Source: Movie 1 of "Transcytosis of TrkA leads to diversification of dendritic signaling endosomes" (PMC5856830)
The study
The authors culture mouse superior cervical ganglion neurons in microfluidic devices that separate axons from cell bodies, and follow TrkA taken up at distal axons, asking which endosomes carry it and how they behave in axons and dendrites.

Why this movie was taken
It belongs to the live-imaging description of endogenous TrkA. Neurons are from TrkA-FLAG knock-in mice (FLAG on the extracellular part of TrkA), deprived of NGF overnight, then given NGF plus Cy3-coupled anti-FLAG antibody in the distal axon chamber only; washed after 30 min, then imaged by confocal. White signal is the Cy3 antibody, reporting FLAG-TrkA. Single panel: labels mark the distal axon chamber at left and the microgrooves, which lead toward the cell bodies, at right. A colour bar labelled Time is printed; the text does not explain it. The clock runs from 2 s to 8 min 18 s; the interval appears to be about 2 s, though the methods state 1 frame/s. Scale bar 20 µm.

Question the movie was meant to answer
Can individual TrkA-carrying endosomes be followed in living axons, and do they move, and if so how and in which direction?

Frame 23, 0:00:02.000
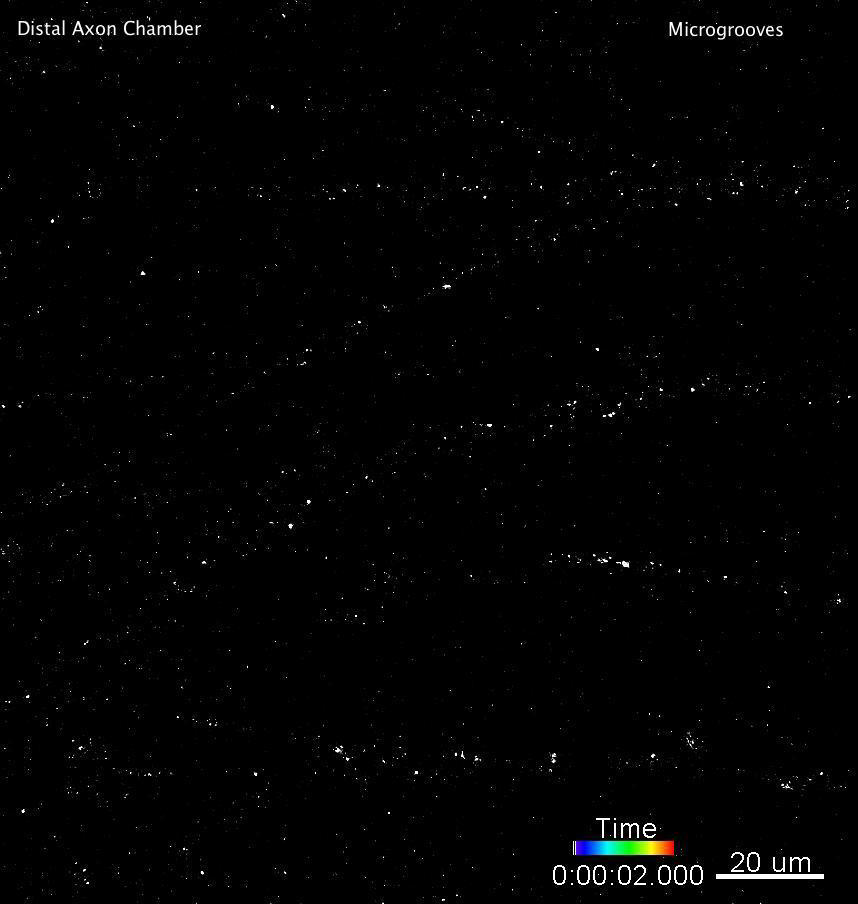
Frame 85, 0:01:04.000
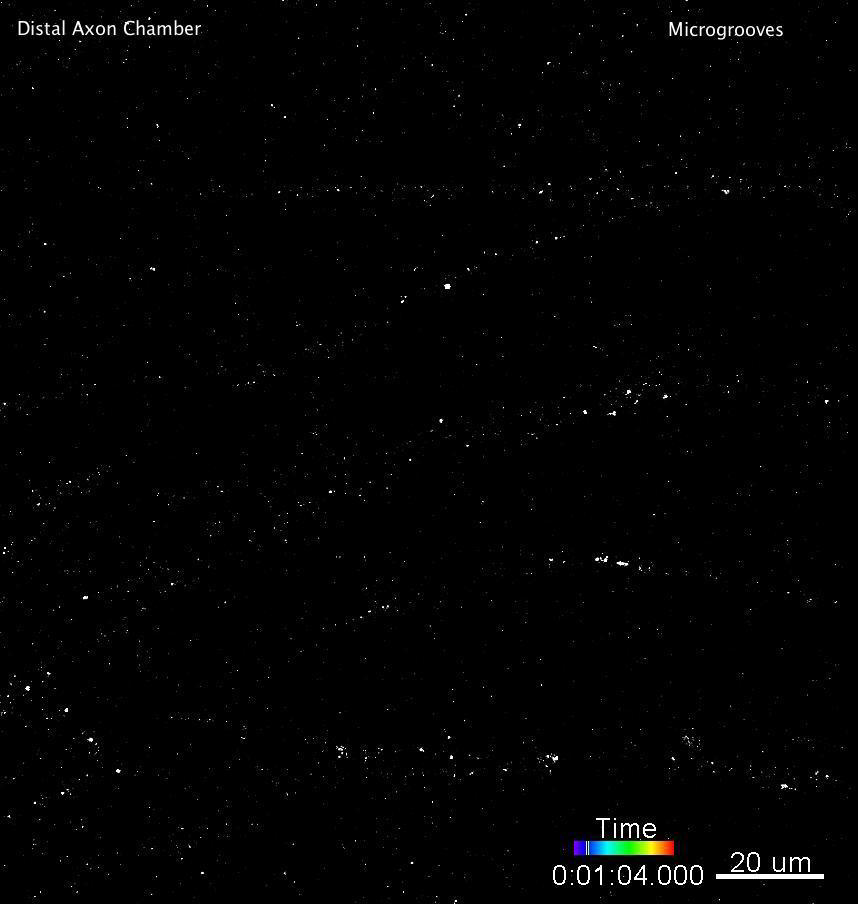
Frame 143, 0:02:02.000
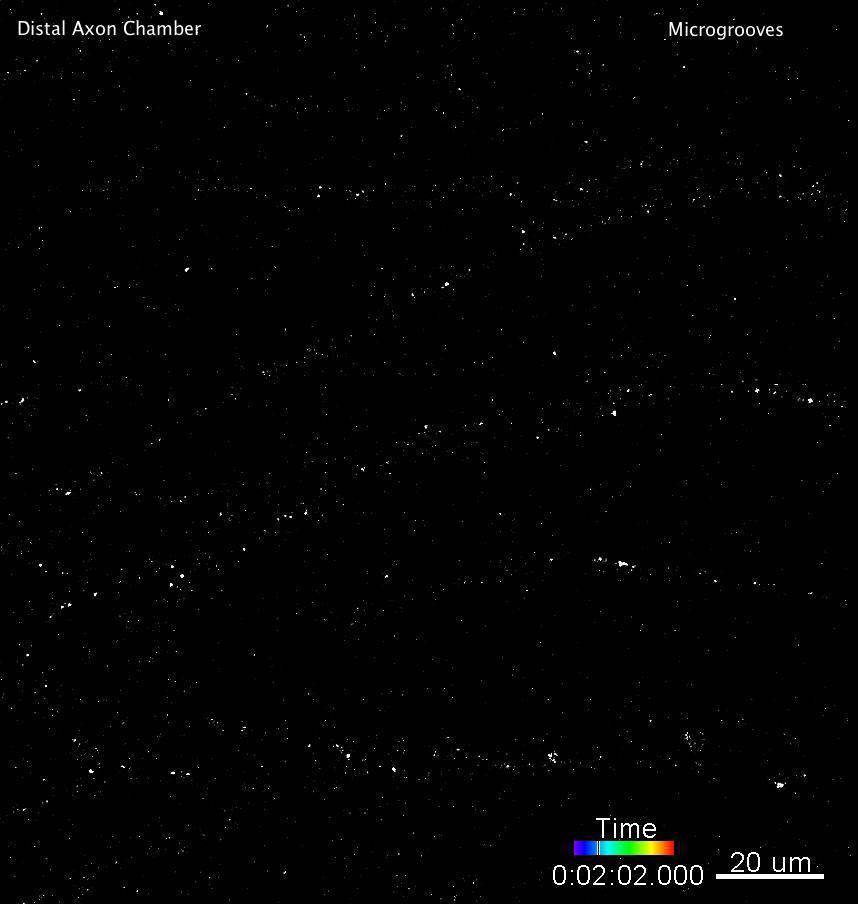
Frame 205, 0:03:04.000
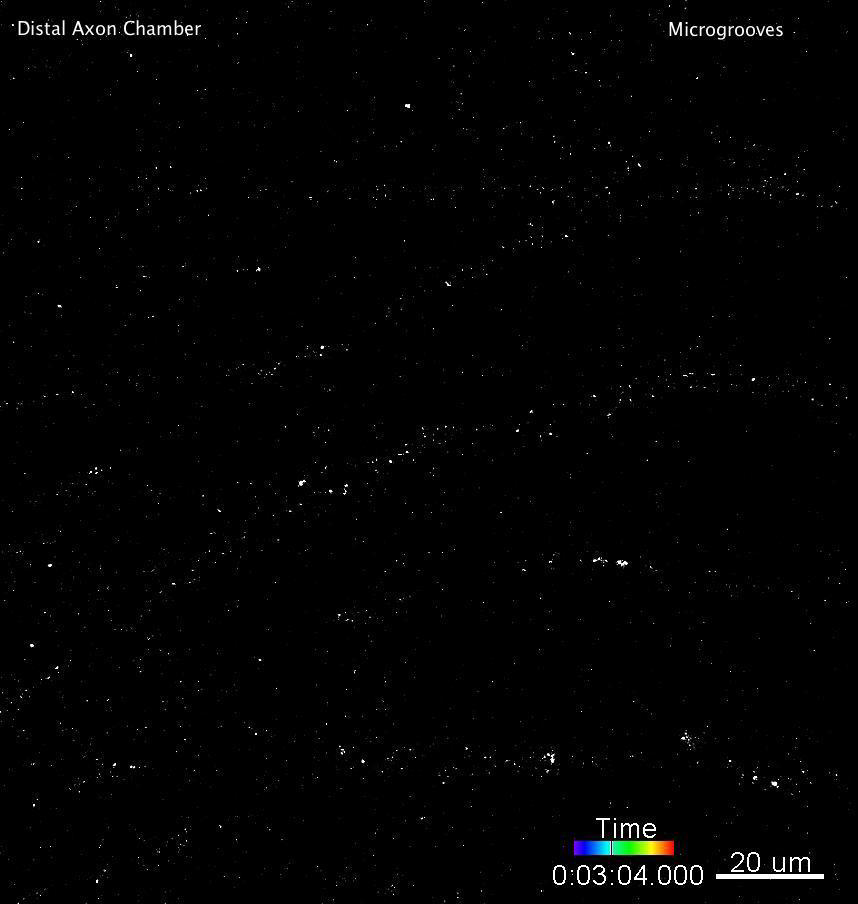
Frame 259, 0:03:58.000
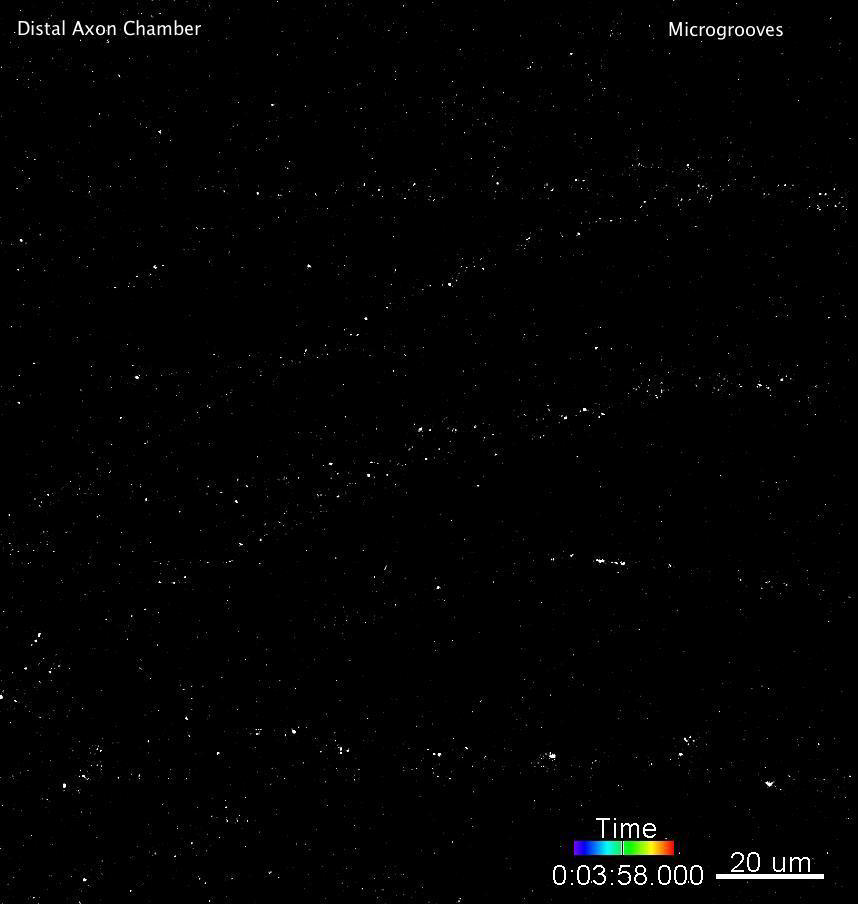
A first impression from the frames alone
Two successive TrkA carriers appear to park at the same spot. Seen, provisionally from sampled frames: the stepwise punctum lingers near one position for about the first 70-90 s and then moves on. Around 3:20-4:02 a second punctum sits at nearly the same place, within about a micrometre, before running on and catching up with the first. The notes follow only the first punctum. Inference: the pause is set by the local track, such as a microtubule end, crossing, mitochondrion or varicosity, and not only by random motor detachment. That would make pausing a property of the axon, and could place local signalling.

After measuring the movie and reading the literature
Two TrkA carriers stop at nearly one spot
Two packages carrying the growth-factor receptor TrkA each stopped for about a minute at nearly the same point on a thin axon path, but at least three others ran through that point and such repeats are no more common than chance once this pair is set aside.

TrkA taken up at axon tips travels towards the cell body in small carriers that run and stop. The question is whether stops are set by the carrier or by the place. The first reader saw two carriers park at one spot on a short horizontal path.

The tests the inference needs came out against it or could not be run. With this pair's second stop removed, stops in the movie do not recur at the same place beyond chance in any of 12 settings (lowest p = 0.056). Three carriers on the path do not agree significantly in where they dwell. Movie 2's axons show no recurrence (0 of 1 testable movie). Whether a microtubule end, crossing, mitochondrion or varicosity lies there cannot be tested, since only TrkA is labelled.

The event itself is real, but was described too simply. Carrier A made two early stops, not one: until frame 62 before a bend, then frames 64-114 about 2 um further on. Carrier B ran in and stopped for about 61 s, frames 220-281, 0.54 um from A's second stop and 2.4 um from its first. Drift is below one pixel and the site is dark between visits. B later met A, as the reader said. Of five carriers that can be followed to the site, two stop and three pass, one of these faint. The passers crossed while A or B stood there or was leaving, so separate tracks or axons in a thin bundle are possible.

A stops often: 13-18% of the path lies within 3-4 px of one of its longer stops, so one match is not surprising, and it was chosen for matching. In favour of a local cause, both stops lie just past a bend and a third faint spot settles about 1.3 um further on. Earlier whole-movie counts showed a modest excess, but it was not robust to settings, removal of this pair and flicker. I put coincidence at about 55% and a leaky local stop site at about 35%.

The paper uses this movie only to show that endosomes can be followed. Its figures show stationary lines and a stationary fraction for axonal endosomes, but no pause positions. Shared, leaky pause positions are already known for synaptic-vesicle precursors in worm axons, where about three-quarters pass, and stop-and-go NGF transport is known. What remains is one pair of minute-long TrkA stops. Many carriers on identified single axons, with microtubule and mitochondrial labels, would settle it.

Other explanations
1. Leaky local stop site at the bend, such as a microtubule end, branch, or unlabelled organelle (about 35%). For: bend geometry, third arrest nearby, B's brief slowing (frames 322-326) at 353 where A parked next, published precedent. Against: 3 of 5 carriers pass, no clustering without this pair, no agreement of dwell, 0 of 1 other movies. The 353 coincidence is not independent, since A and B had just met.
2. Different axons in one thin bundle, sharing only the bend (not excluded, overlaps with both readings). The paper's CTXB-488 image shows bundles and thin strands; B lies 1.7 px to one side of A; passers cross while the site is occupied.
3. Artefact such as drift, flicker, repeated frames (under 3%): tracks in and out, dark gap, drift under 1 px.
4. Residue left by A captures B (about 3%): nothing above background is seen between the stops, though unlabelled residue cannot be excluded.

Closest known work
Nearest: PMC7873188 (Gramlich et al. 2021; opened, passages read). In C. elegans axons, different synaptic-vesicle precursors pause repeatedly at the same kymograph positions, taken as microtubule ends from the authors' earlier work; about 73% traverse there against about 90% at random positions. Same: shared, leaky pause positions, in retrograde movement too. Differs: cargo, many vesicles per site, mostly sub-second pauses, not about a minute. Left as new here: only one pair of TrkA carriers with long stops, not beyond chance.
PMC9008462 (opened, passages): retrograde BDNF quantum dots in DRG axons pause; its introduction cites earlier work attributing NGF-endosome pauses to local axon structures. No shared-position map in the passages read.
PMC4735336 (opened, passages): fluorescent NGF vesicles are stop-and-go, about 55% of time moving.
PMC4674899 (opened, passages): stalls from laser-affected nanoparticle tethering; a different effect.
Abstracts only: PMC6333918 (late endosomes often pause on mitochondria), PMC6884526 (TrkB amphisomes signal at boutons), PMC11544082 (signalling endosomes accumulate at the distal node). Che et al. 2016, on cargos slowing at stationary organelles, was seen only as a reference title.

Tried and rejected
A first automated revisit count (205 pairs vs 11 expected) was dropped: most were static spots flickering, and only 5 had a dark gap. Restricting to stops dark before and after gave an excess that included the A/B pair: 10 vs 4.7, p = 0.03, and 15 vs 5.8, p = 0.002 at a lower threshold (in the second list the A/B pair is absent and several pairs look like flicker of the same spot); 2 vs 0.2, p = 0.03, for stops of 20 s or more, but 6 vs 3.1, p = 0.10, in a variant. With B's stop removed and 12 settings tried, none is significant (lowest p = 0.056). I therefore do not rely on the earlier excess. The automated test does find the A/B pair, so it can find a visible case. Position-resolved dwell correlation: not significant. The reference-spot drift check failed after frame 280 as that spot faded; block registration was used. Apparent links between one carrier leaving and another arriving were noticed but not tested.

